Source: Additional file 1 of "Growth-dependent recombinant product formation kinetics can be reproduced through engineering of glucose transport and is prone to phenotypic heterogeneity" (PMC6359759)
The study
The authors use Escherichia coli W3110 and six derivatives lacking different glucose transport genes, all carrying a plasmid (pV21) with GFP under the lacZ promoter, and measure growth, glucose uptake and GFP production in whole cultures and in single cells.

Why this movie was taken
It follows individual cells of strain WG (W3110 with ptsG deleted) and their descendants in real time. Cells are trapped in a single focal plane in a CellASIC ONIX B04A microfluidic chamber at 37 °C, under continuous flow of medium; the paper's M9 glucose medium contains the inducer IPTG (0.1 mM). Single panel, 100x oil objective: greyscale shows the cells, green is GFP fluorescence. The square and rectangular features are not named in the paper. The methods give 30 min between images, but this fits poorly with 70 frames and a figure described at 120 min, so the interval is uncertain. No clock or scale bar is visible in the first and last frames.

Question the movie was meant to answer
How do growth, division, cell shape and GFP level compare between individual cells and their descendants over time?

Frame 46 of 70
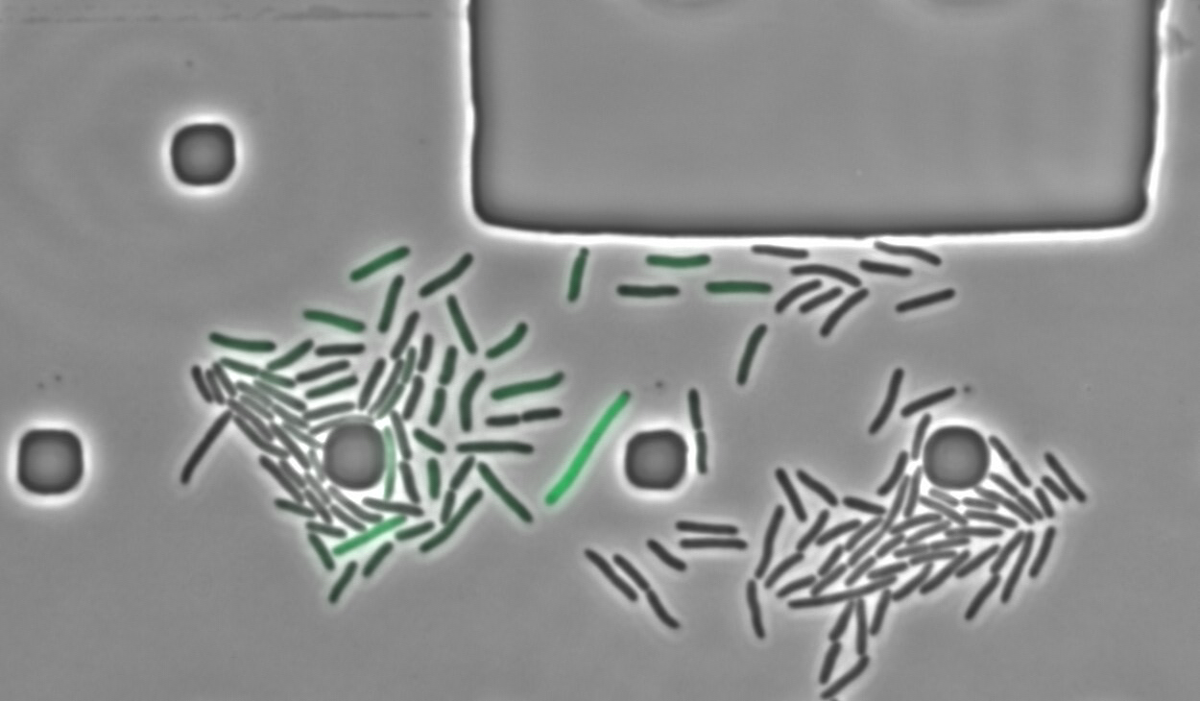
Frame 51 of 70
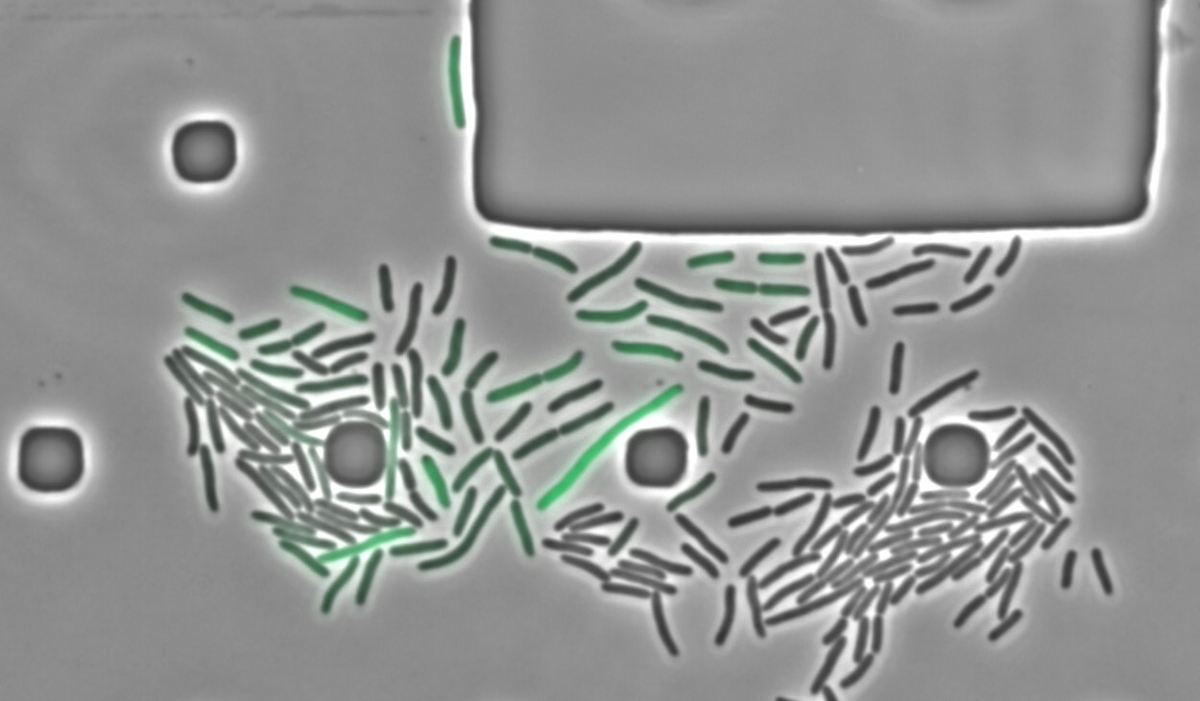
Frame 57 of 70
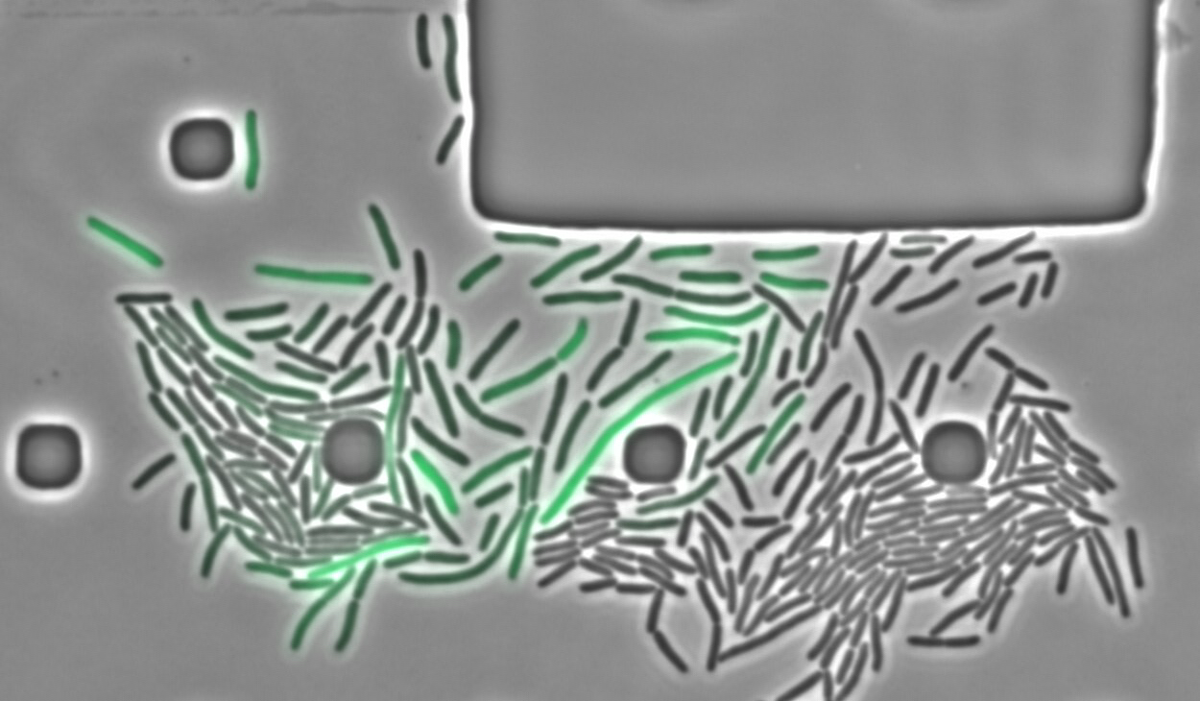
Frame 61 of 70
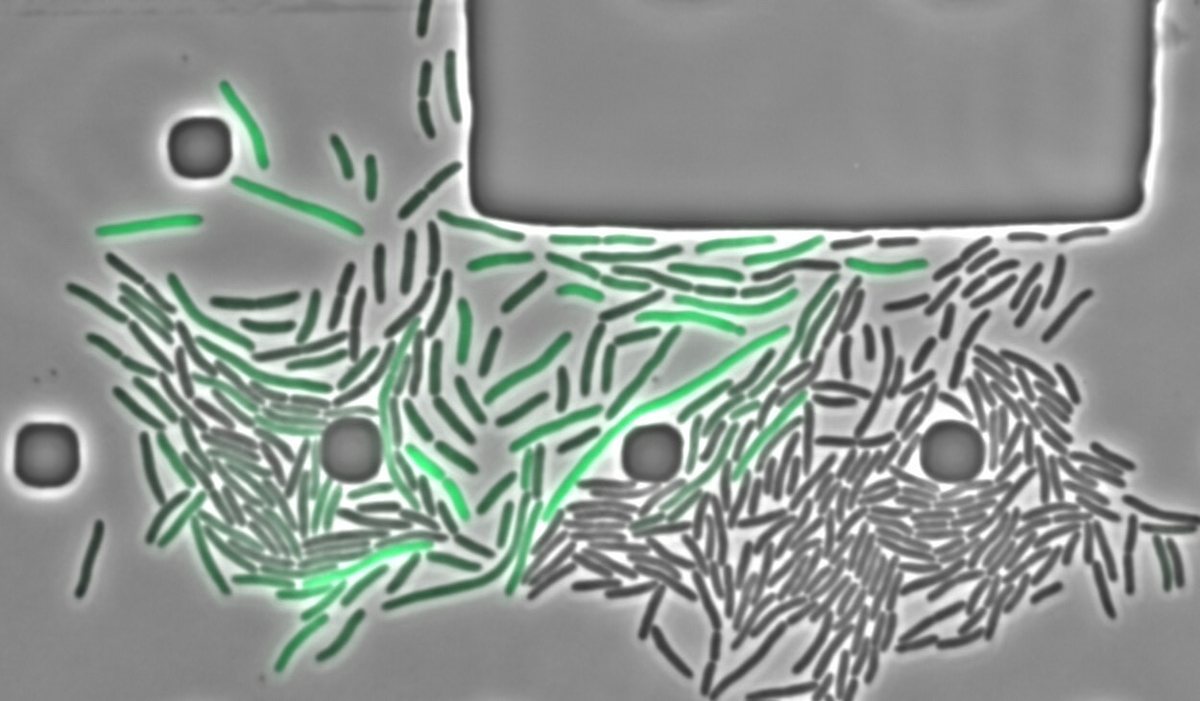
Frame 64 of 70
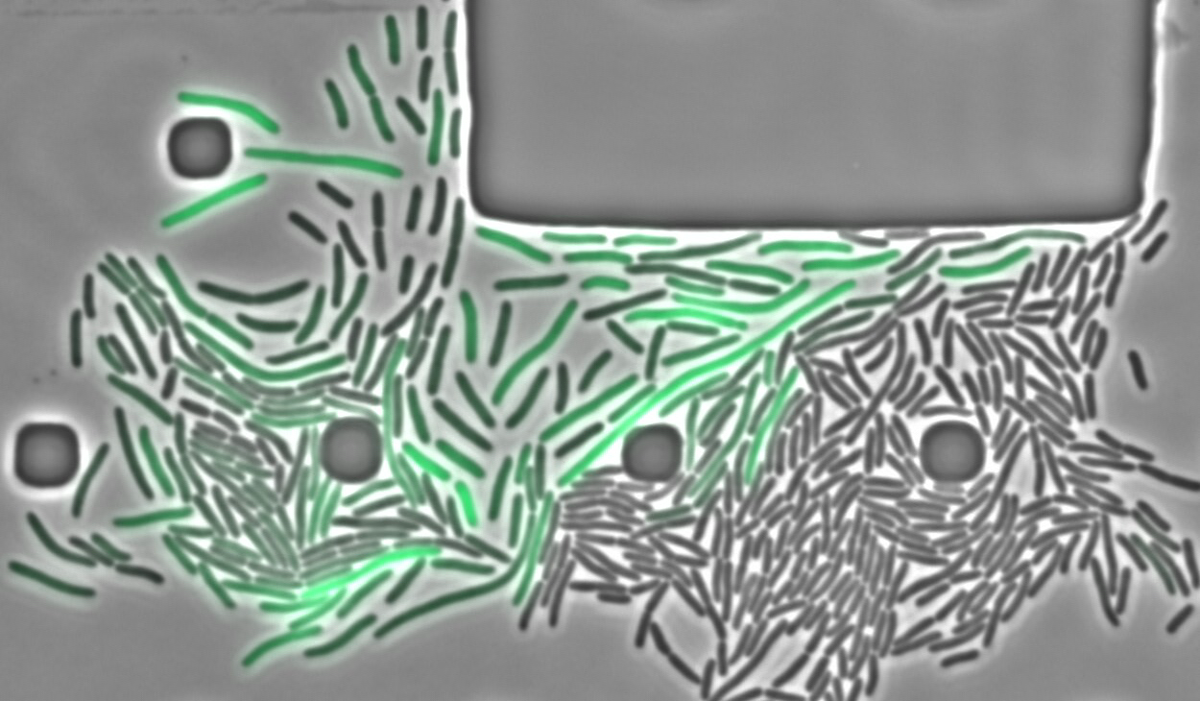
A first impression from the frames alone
Apparent sisters part in GFP within about one generation, and the brighter one also elongates without dividing. Frames: two moderately positive rods under the block each split by about frame 50. The upper daughters stay similar. The lower two start similar, but by frames 54–57 the one nearer the free lineage is brighter, and by frames 60–62 it is an isolated, bright, lengthened, undivided rod. Its apparent sister stays dim. Inference: this is a tighter comparison than distant cousins, because birth time, medium and neighbours are nearly shared. It points to a fast intrinsic split, such as unequal plasmid partition, a burst of expression or a switch in IPTG uptake, rather than a slow gradient. The notes describe divergence between branches, not within one sister pair.

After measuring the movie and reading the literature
Sister bacteria briefly differ in brightness, then converge
In one pair of E. coli sisters, GFP was equal at birth, differed up to about 1.6-fold (1.8-fold after correcting for neighbours' glow), and was nearly equal again about thirteen frames after birth, while both cells lengthened without dividing, so this is ordinary variation in timing and not a lasting split.

What cannot be tested comes first: this movie is a display composite with no plasmid label, so the cause of any sister difference is out of reach. What can be tested is whether the difference is real and lasting, in one pair.

It is real. Under the large block a green rod forms a septum in frames 50-51 and is two cells by frame 52. GFP along the mother is even, and the daughters start equal at 37 units each. The right sister then becomes about 1.6 times as bright as the left over frames 56-60. Subtracting local glow makes the gap larger, up to 1.81 in frame 60. The neighbouring pair stays matched at 0.97-1.11. Cell interiors are not saturated.

It does not last. From about frame 61 the left sister brightens, and the corrected ratio falls to 1.12 in frame 64 and 1.04-1.05 in frames 66-67. The raw values suggest that the left overtakes, but glow accounts for that. Nor does elongation mark the brighter sister: none of the four granddaughters of the two rods divides in frames 52-66, all roughly double in length, and the two sisters are almost equally long by frame 62.

So in this pair the biology is a difference in timing, not a separation of fates. Promoter noise, plasmid dosage and inducer timing remain open; a stable switch in one sister is unlikely. In rough tracking, 7 of 16 fluorescent pairs, this one included, differ by 1.5-fold or more five frames after birth, though several are dim or crowded. Against a strong inheritance story, sisters were not clearly more alike than random green pairs.

I also considered whether late division was inherited by all four cells independently of their GFP. The numbers weaken this: the dim sister passed the dark cells' median division length, 80 px, only when its own GFP was already 68 units, and dark cells' upper tail reaches 112 px. The source paper's link between GFP and filamentation is enough.

The paper shows stills and intensity distributions in Fig. 6 and reports heterogeneity within the colony, but does not follow sisters. The sister behaviour is already in print: PMC7932692 found plasmid GFP identical in sisters at separation and diverging within two cell cycles. PMC3640066 reports sister pairs in which only one switches on lac. This movie adds one example.

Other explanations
1. Unequal plasmid partition. For: multicopy plasmid; LR born about 17% longer; rates part at once. Against: the gap closes within one uninterrupted cell cycle, though copy-number control could restore it. Untested. About 0.25, as a contributor inside the ordinary reading.
2. Stable bistable or IPTG-uptake switch in LR only. For: the paper calls the system bistable. Against: both sisters were already green, the change is graded, and LL reaches 1.04-1.12-fold of LR after correction. About 0.07.
3. Neighbour glow. Against as cause of the gap: correction enlarges it, to 1.81 in frame 60. For late: glow around LL rises to 28 units in frame 67 and explains the apparent overtaking. About 0.02 for the divergence.
4. Slower dilution in LR. For: LR grows more slowly in frames 52-61, 0.043 against 0.054 per frame. Against: summed GFP also parts, up to 1.72-fold. Minor contributor.
5. Wrong sister or track swap. Against: visible septum, continuous length, and the same neighbour order across the shift in frames 61-62. About 0.03 through frame 66.

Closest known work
Nearest: PMC7932692 (opened), Vashistha et al., eLife 2021. Trapped E. coli sisters: GFP fluorescence from a medium-copy plasmid is identical just after separation and diverges within two cell cycles; a lac-promoter GFP in lactose medium likewise shows short memory (two generations or less). Same: sister comparison, equal start, timescale. Different: strain, medium, many pairs. Left as new here: only one more example, in a ptsG mutant under IPTG.
- PMC3640066 (opened): lac induction after a nutrient shift; sister recovery delays correlate (r2 = 0.52, 75 pairs), with other pairs where one switches and the sister does not. Different: different condition, timing of recovery.
- PMC4985164 (opened): rare high producers and filamentous non-dividing cells in microfluidics; no sister analysis in the passages read.
- PMC10960800 and PMC3061898 (abstracts only): plasmid copy-number noise and irregular plasmid distribution between daughters.

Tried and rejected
- Persistent split: rejected by following the pair to frame 67 with glow subtracted.
- LL overtaking LR: dropped, within the glow correction.
- Elongation specific to the brighter sister: rejected, 4 of 4 elongate.
- Saturation, glow as cause of the gap, and asymmetry in the mother: rejected.
- Inherited delay of division: downgraded. Automatic division lengths (medians) are 80 px for dark cells (n=47; 90th percentile 112), 98 px for GFP 25-50 (n=7) and 114 px for GFP of 50 or more (n=2). Lengths of 108-118 px are therefore long but near the dark cells' upper tail, which may include merged objects, and the trend fits the paper's GFP-filament link.
- Comparison of 16 pairs: used only as a rough rate; it includes this pair, is not glow-corrected, and its thumbnails leave crowded pairs unconfirmed.
- LL in frames 69-70 (merged) and UL near the wall (under-segmented area) were not used.

